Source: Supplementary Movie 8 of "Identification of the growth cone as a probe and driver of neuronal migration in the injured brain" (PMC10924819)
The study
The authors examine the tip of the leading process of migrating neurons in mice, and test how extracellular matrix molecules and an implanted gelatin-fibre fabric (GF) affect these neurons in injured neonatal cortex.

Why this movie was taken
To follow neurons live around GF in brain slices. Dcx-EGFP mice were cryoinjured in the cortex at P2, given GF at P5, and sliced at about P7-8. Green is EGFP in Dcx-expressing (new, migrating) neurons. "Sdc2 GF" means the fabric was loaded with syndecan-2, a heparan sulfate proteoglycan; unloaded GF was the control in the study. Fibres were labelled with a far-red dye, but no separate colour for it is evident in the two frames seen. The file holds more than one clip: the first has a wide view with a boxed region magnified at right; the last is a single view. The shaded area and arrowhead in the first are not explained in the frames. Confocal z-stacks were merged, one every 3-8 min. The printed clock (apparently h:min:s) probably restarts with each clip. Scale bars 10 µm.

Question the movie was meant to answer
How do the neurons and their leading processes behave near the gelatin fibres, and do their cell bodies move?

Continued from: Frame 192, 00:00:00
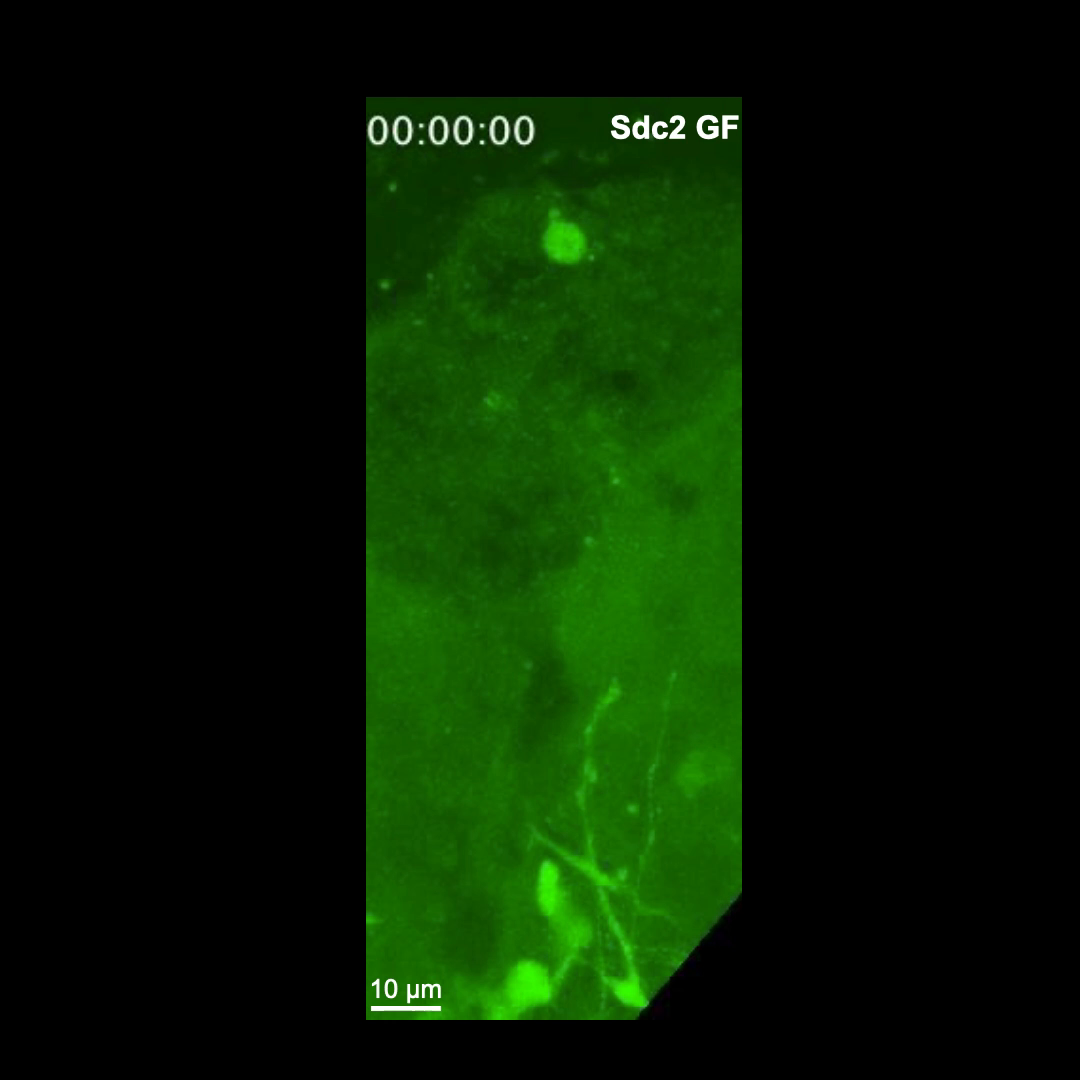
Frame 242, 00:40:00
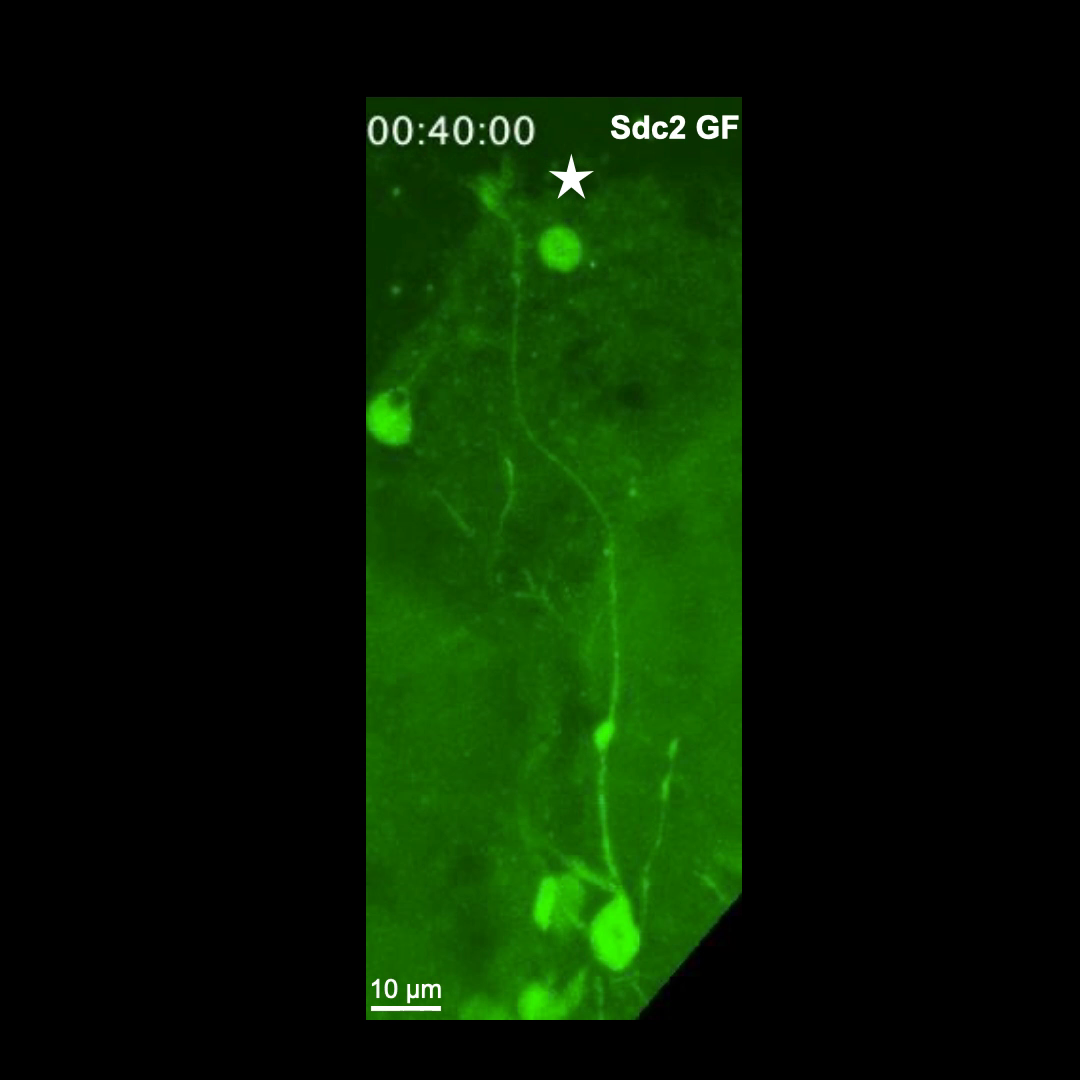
One neuron now shows a very long leading process while its soma lags behind. The process resolved at the start was about 45 µm; by 40 min it spans roughly 110 µm, ending in a splayed, growth-cone-like tip at the tissue border near the star, which may mark the fabric beyond. Little of that gain need be new growth. A bright patch lies on the later path, near the tip, at 8 min, and faint stretches of the far shaft are already traceable beside the round soma by 16 min, so growth alone would need several micrometres per minute. The distal process was probably there, too thin or out of focus, and brightens from 16 min onward, perhaps as cytoplasm fills it. The tip itself changes from a narrow end at 24 min to a splayed one at 40 min, probing the border.

A swelling enlarges about 28 µm ahead of the soma. In cortical interneurons the centrosome enters such a swelling before the cell body follows, though usually nearer the soma (PMC7642122), so this could be preparation for a step. The soma shifts only several micrometres, with no sustained run, and looks briefly separate from the process at 32 min, so its ownership is likely but not certain.

Elsewhere, branched tips form and change, probing nearby tissue, and another soma appears at the edge. The round soma stays put.

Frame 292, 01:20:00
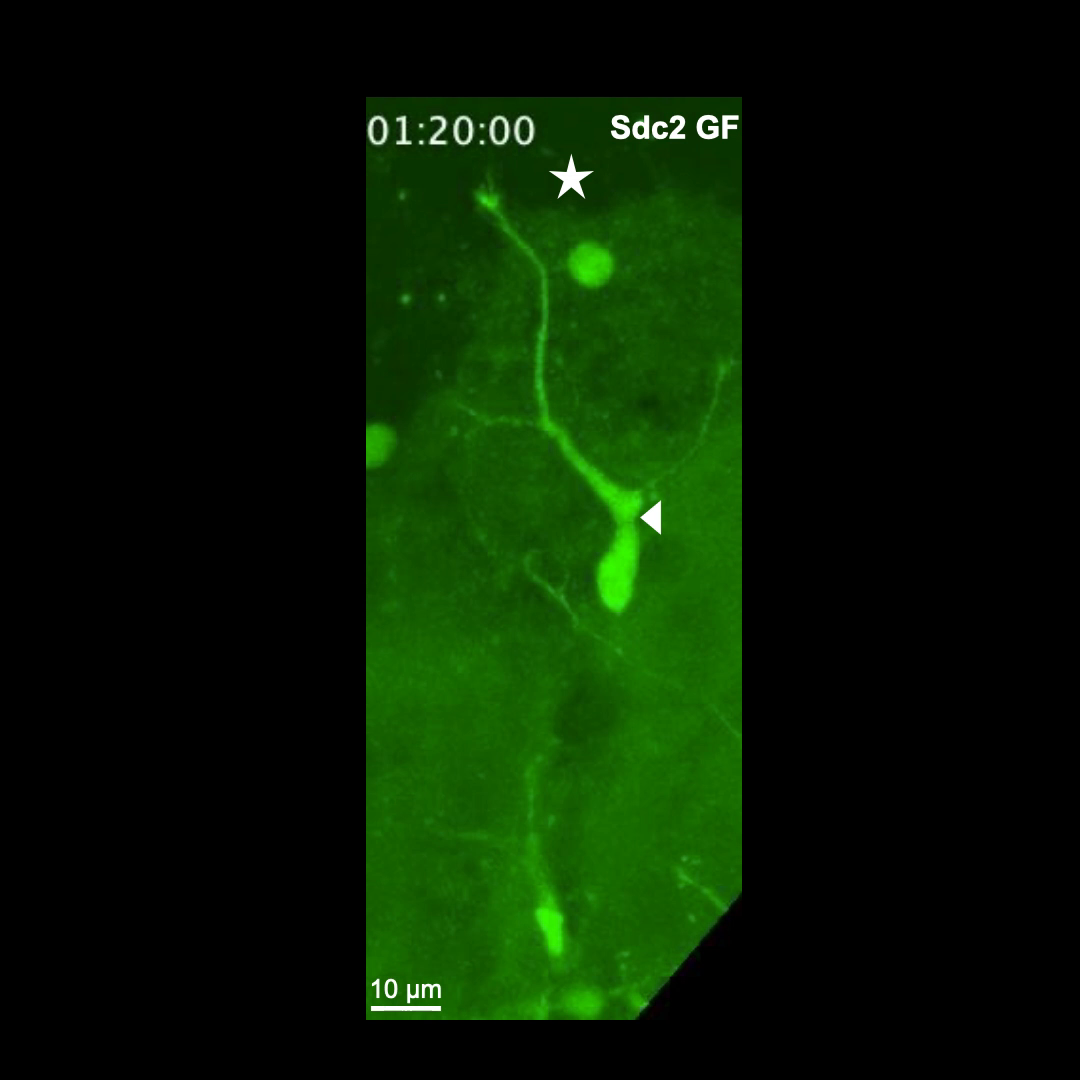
The neuron with the long leading process now brings its soma forward in steps, about 50 µm in 40 min, settling the doubt about ownership. The soma waits until 48 min, then reaches the former position of the swelling by 1:04, at roughly 2 µm/min. It nearly stops until 1:12 while a second dilation forms ahead, beyond a thin neck, then moves another 18 µm or so. Swelling first, soma second, seen twice, supports my idea that dilation prepares nucleokinesis; actomyosin probably pushes from behind, and at 1:12 a short tail trails the soma, gone by 1:20.

Meanwhile the tip crosses the tissue border by 48 min and keeps remodelling a few micrometres, at most about 7, inside the dim zone near the star, without further sustained advance, so the process shortens to about 60 µm and thickens. This suggests the tip is held there, possibly on the fabric, while the soma catches up. Side branches of about 20 and 13 µm now extend from the shaft, probably sampling other routes.

The round soma near the star moves only about 5 µm, together with the tissue around it, while a rear neuron extends its own process forward.

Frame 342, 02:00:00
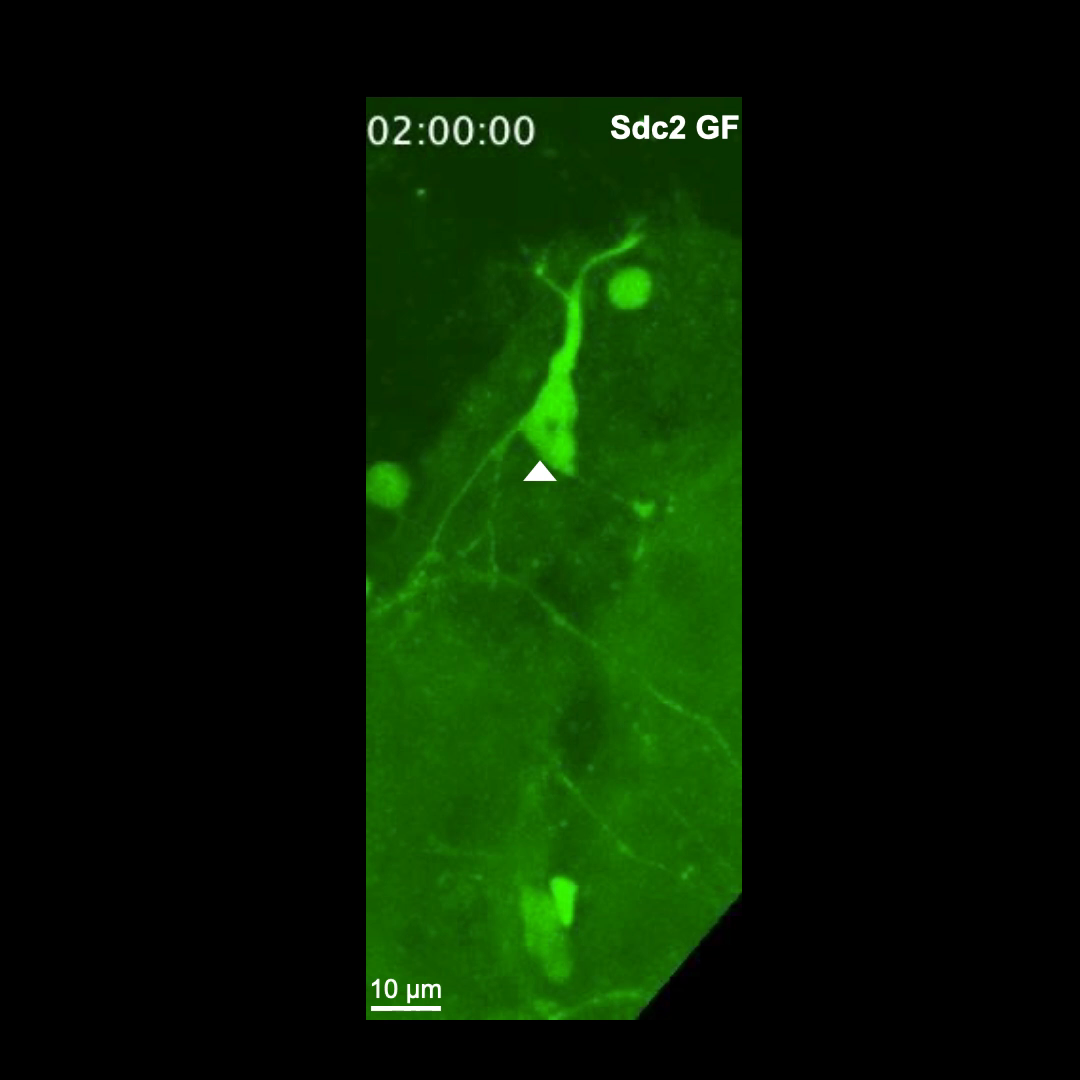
The leading neuron makes two more somal steps, about 13 µm each, and now sits at a branch point of its own process. By 1:36 its soma has entered the second dilation, leaving a small bright remnant; it then waits until 1:52, and by 2:00 has jumped to the branch point. A thin strand links its rear to what is probably that remnant, suggesting a trailing process drawn out as actomyosin contracts.

Meanwhile the tip chooses a new direction. It withdraws from the dim zone to the tissue border by 1:36 and spreads into a fan by 1:44; a second branch forms by 1:52, and by 2:00 this branch thickens beside the round soma, along the border, while the old fan shrinks to a twig, probably as microtubules and cytoplasm enter the favoured branch. Since the old tip pulls back several micrometres relative to the round soma, my idea of firm anchoring is weakened: the hold, if any, was temporary.

Of the side branches, one disappears; the other grows more than 20 µm rearward, toward an advancing process from another neuron, although contact is unproven. The soma tapers into the forward branch but still lies where the two part, so its choice is not yet made. The rear neuron loses its visible process and makes no clear advance.

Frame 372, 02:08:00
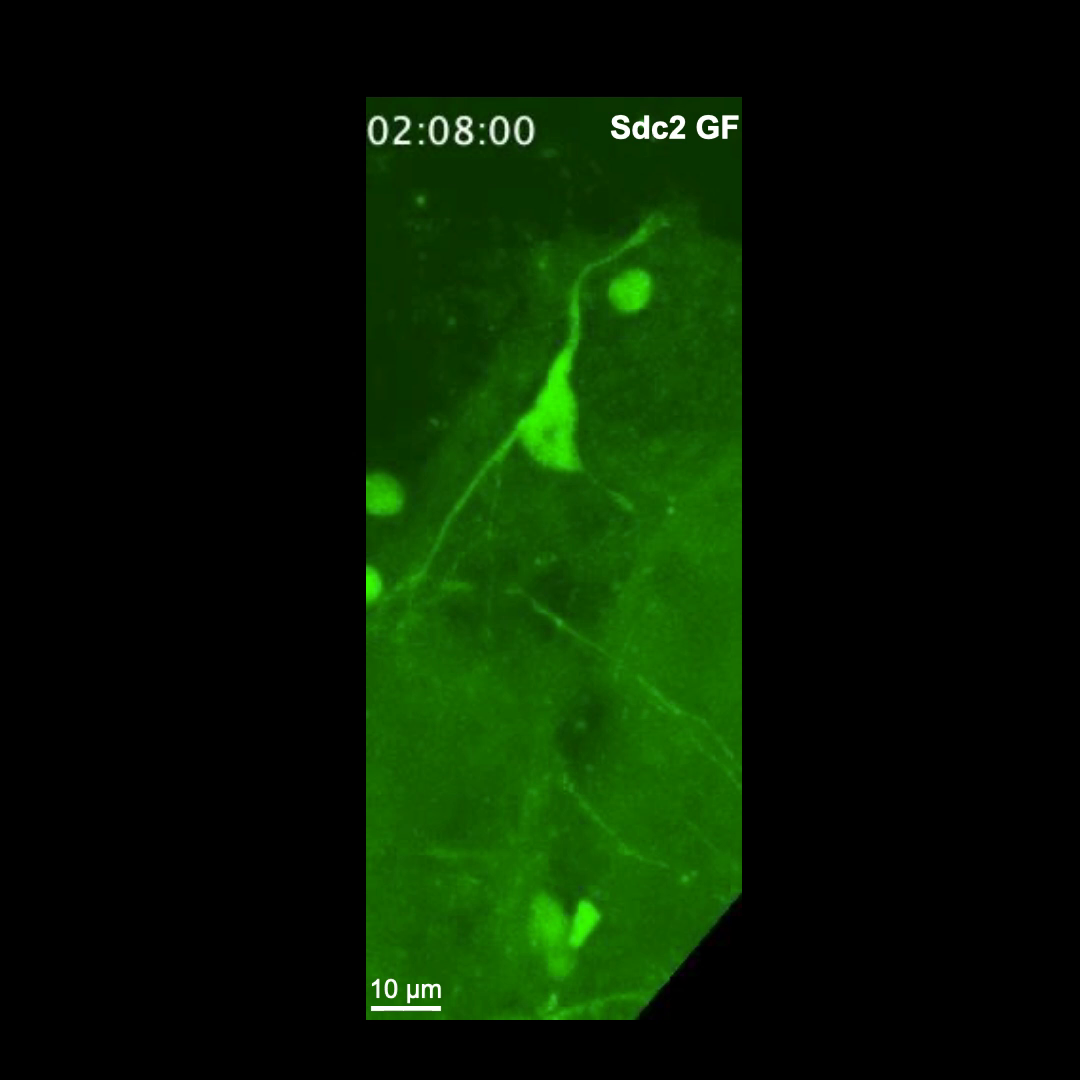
The leading neuron pauses its soma again while its process resolves which branches to keep. The soma shifts by only a micrometre or so, but its forward tip advances about 4 µm past the round soma, and the rival branch left from the old fan is almost gone. This supports the idea that the newer branch has won, probably by holding its microtubules while the other was dismantled.

The forward shaft thins markedly as the rearward branch becomes thicker and brighter near the soma, although its fine offshoots fade. Cytoplasm may be redistributing between the two, and the soma still sits where they part, so reversal remains possible. The trailing remnant shrinks and lies about 3 µm closer to the soma, consistent with retraction.

The rear neuron shifts and tilts without clear advance. The clip ends on a held view, showing that somata can follow their processes in steps; syndecan-2's contribution still needs the unloaded control.

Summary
Young Dcx-EGFP neurons in injured cortex migrate in two linked stages: a leading process explores and finds a path, then the soma follows in jumps. In the first clip, a process reached the presumed fibre edge by 0:08, stalled, then turned along it by 0:24; a thin spindle, perhaps a squeezed soma, ran along it by 1:04. The arrowhead neuron moved about 40 µm along the edge between 1:44 and 2:16, paused, then apparently jumped another 20 µm by 3:04. Fine branched tips probed the shaded zone, notably from 2:40 to 3:12, one of them about 25 µm inside it at 3:04.

In the second clip, one neuron's process was resolved over about 110 µm by 0:40, though much of it was probably there earlier, and its tip reached a few micrometres past the tissue border near the star by 0:48. Its soma then advanced about 50 µm by 1:20 and two further steps of about 13 µm by 2:00, while the tip withdrew to the border by 1:36 and chose a new branch. By 2:08 the soma had paused at the branch point. This rhythm fits actin-driven exploration and adhesion at the tip, with microtubules and actomyosin moving the nucleus and soma, although none of these was labelled.

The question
The movie answers partly. Processes extend, bend along the presumed fibre edge and branch over it (0:24, 2:48, 3:04, 3:12), and cell bodies do move. The second clip shows this most clearly, from 0:40 to 2:00, because one isolated neuron can be followed. The arrowhead neuron agrees (0:00 against 2:40); its later jump (2:56 to 3:04) is likely, since the junction cell's soma is seen beside it, but the area is crowded. Not every neuron advances: the lower bright cell crosses the edge without sustained progress, and the rear neuron makes no clear advance. Fibre contact is unproven in merged stacks. This movie has no unloaded fabric. In the study's unloaded clip (Supplementary Movie 9), processes also spread over the outlined fabric for hours but were withdrawn by 7:30, and the soma made no sustained advance. So touching fabric does not need syndecan-2, and a difference in what follows is possible, but single clips cannot establish it.

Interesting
First, a swelling formed ahead of the soma twice (0:40 and 1:12), and the soma then occupied it. This could be the dilation that receives the centrosome before the nucleus, as in cortical interneurons (PMC7642122). I am fairly confident of the sequence, not of its contents; labelling centrosome and nucleus, then inhibiting myosin II, would test it.

Second, at 2:00–2:08 a rearward branch thickened while the forward shaft thinned. The neuron may be redistributing microtubules and cytoplasm before choosing or reversing direction. Confidence is moderate for the change, low for its meaning. Longer imaging with a microtubule plus-end marker, or local severing of one branch, could show what decides.

Third, the arrowhead neuron followed the edge rather than entering the shaded zone. This could be guidance by fibre shape, by bound syndecan-2, or by softer tissue there. Confidence is low because the outline is drawn on and depth is lost. Imaging the fibre dye in three dimensions, with loaded and unloaded fibres and heparinase treatment, would separate these.

